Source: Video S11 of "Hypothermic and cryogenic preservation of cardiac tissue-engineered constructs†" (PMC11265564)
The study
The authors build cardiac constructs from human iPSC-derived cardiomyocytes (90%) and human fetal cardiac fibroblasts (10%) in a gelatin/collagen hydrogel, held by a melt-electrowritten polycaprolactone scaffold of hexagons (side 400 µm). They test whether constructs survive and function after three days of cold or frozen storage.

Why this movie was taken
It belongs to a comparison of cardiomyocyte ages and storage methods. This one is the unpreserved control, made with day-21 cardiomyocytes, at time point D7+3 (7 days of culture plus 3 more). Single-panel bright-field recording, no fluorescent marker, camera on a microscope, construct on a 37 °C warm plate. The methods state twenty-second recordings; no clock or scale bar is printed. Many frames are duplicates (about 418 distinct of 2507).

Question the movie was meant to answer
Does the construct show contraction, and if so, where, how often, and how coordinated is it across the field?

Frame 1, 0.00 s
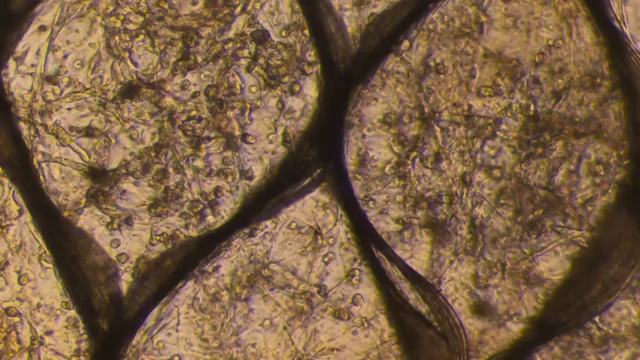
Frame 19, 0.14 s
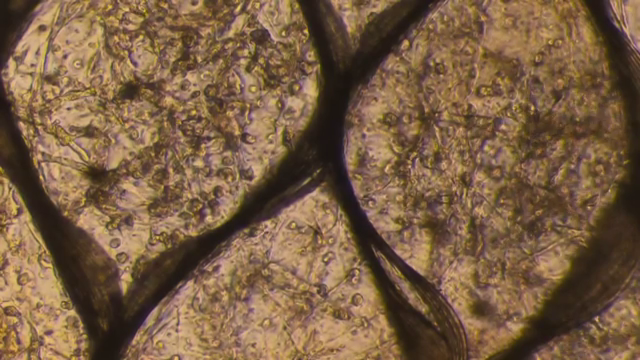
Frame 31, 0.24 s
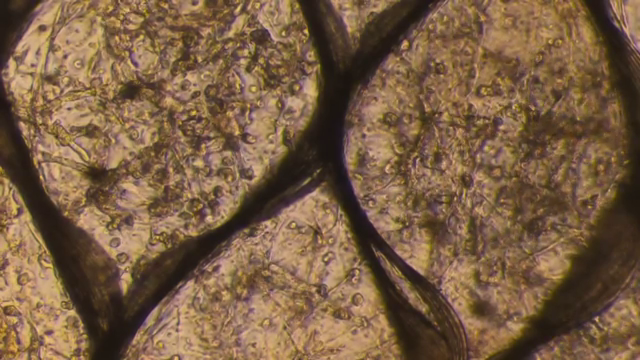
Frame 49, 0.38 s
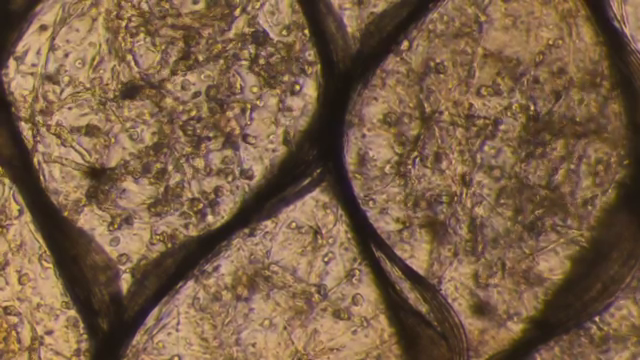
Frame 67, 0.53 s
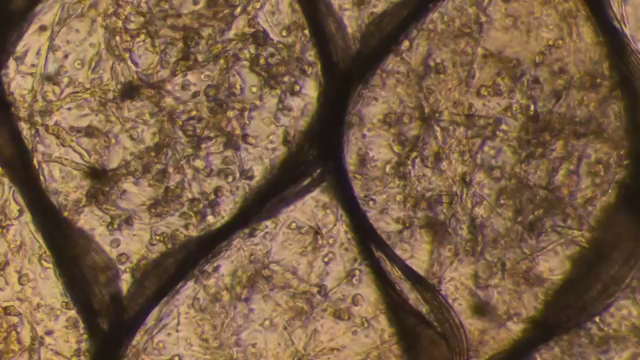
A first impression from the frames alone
The left compartment contracts last although it shares a wall with the tissue that contracts first. From the notes: tissue beyond the left-hand strut moves by 0.12 s, the right compartment is half-shortened at 0.18 s, the lower one at 0.23 s and the left one at 0.27 s, and the order recurs. Inference: if the early tissue is the source, its excitation does not cross the nearest wall quickly. The left compartment may be reached by a detour, or from a different source outside the field. The struts would then differ in how well they pass the beat, instead of each adding the same delay.

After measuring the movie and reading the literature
Neighbouring heart-tissue compartments beat in fixed order
In one lab-grown heart tissue, the compartment that contracts last lies beside the tissue that contracts first, about 150 thousandths of a second apart in 35 of 35 beats measured, so the thin wall between them seems not to pass the beat quickly, although electrical activity was not recorded.

No voltage, calcium, pacing or cutting test exists for this strut, so only the contraction order is shown; its electrical cause is inferred. All counts are beats in one construct.

The order is real. The field beats every 0.537 s. Tissue beyond the left strut reaches half contraction at -120 to -88 ms, the right compartment at -42, the lower at about 0 and the left at +28 to +57, in the same order in 35 of 35 beats. A picture-difference measure that needs no direction choice agrees. Drift is under half a pixel.

I then measured each wall from bands on both sides. The left strut carries the largest step, 154 ms, later in 35 of 35 beats. The upper wall between right and left has 115 ms (35 of 35), in a band overlapping an unusual patch. The other three steps are 31, 17 and 11 ms, and the 17 ms one, at the middle strut, was usable in only 17 of 35 beats. There is no early strip inside the left compartment along the left strut, which was the reader's first refuting pattern. So the walls do not all add the same delay, and the left strut does not appear to pass the beat quickly.

Some results cut the other way. Two of four regions are not flat: timing slopes across the lower compartment and the far-left tissue. Two walls of the left compartment are slow, so that compartment may be late in itself. A route through the lower compartment gives a continuous sequence (-41, +1, +31, +40 ms), yet left tissue along the middle strut is not early. A source outside the field, the second refuting condition, is not excluded. Nor is a circulating rhythm, because far-left may follow the previous left beat by 385 ms. Jitter shows no driver.

A patch in the left compartment contracts strongly on alternate beats only, over 35 beats; the supplied kymograph crosses it and shows half the true rate.

No other movie repeats the large step: S12 has 0-40 ms at six walls, S1 has 5 and 25 ms at two measurable walls, S7 gave no clean beat, and the calcium movies show essentially one compartment.

The paper reports rates and general synchrony, with no order or delay found in the text searched, Figs 1, 2, 3, 5 or the supplement text. PMC13577836 already proposes that hexagonal scaffolds partly compartmentalize such tissue. What remains new is a wall-by-wall, beat-by-beat example.

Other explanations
1. Common source outside the field, reaching compartments separately (a route, compatible with weak coupling; about 50%): early tissue lies at both lateral edges and partly at the bottom edge. This is one of the reader's own refuting conditions and is not excluded.
2. Circulating rhythm, 10-15%: far-left may follow the previous left beat by about 385 ms. Visible lags span only about 170-220 of 537 ms.
3. Late contraction of the left compartment itself (longer excitation-to-contraction latency), 10-15%: fits the large steps at both walls A and C; needs calcium or voltage.
4. Mutually entrained separate pacemakers, 10%: free-running ones are disfavoured by bounded lags, but S12 shows that one compartment can carry a second rhythm.
5. Passive dragging as sole cause, under 5%: left tissue moves about 20% of its range before its own upstroke, but the half-times come from the later, large upstroke.
6. Camera, drift or compression artefact, under 3%.

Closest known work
PMC13577836 (opened by passages): hexagonal melt-electrowritten scaffolds with iPSC cardiomyocytes and cardiac fibroblasts; fibroblasts lower conduction velocity (6.9 to about 3.5-4 cm/s), and the authors suggest the scaffold 'may partially compartmentalize the developing syncytium' and limit coupling between adjacent regions. Same architecture and idea. What is left as new: beat-by-beat mechanical offsets wall by wall in one construct, and a patch that contracts strongly on alternate beats. Not opened, search results only: PMC4585316 (slow conduction in mixed strands), PMC5081362 (myofibroblast coupling, simulated), PMC5874259 and PMC3817246 (source-sink mismatch and block), PMC5583397 (optical flow, active versus passive motion).

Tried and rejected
- Separate 1.78 Hz far-left rhythm and dip at 8-10 s: largely a fixed-reference artefact under drift; reduced, not abolished, by a rolling reference.
- Kymograph's 1.07 s as the field rate: it is the alternate-beat patch.
- 'Flat compartments, jumps only at walls': true for left and right, not for lower and far-left.
- Direction of spread from jitter: correlations too weak.
- Entry side of the left compartment: 20% times give no significant direction; 50% times are later rightward, partly from the patch.
- Middle-strut step: measurable in only 17 of 35 beats.
- S1 lower compartment offsets: too few usable blocks.
- Calcium movies: essentially one compartment in view.

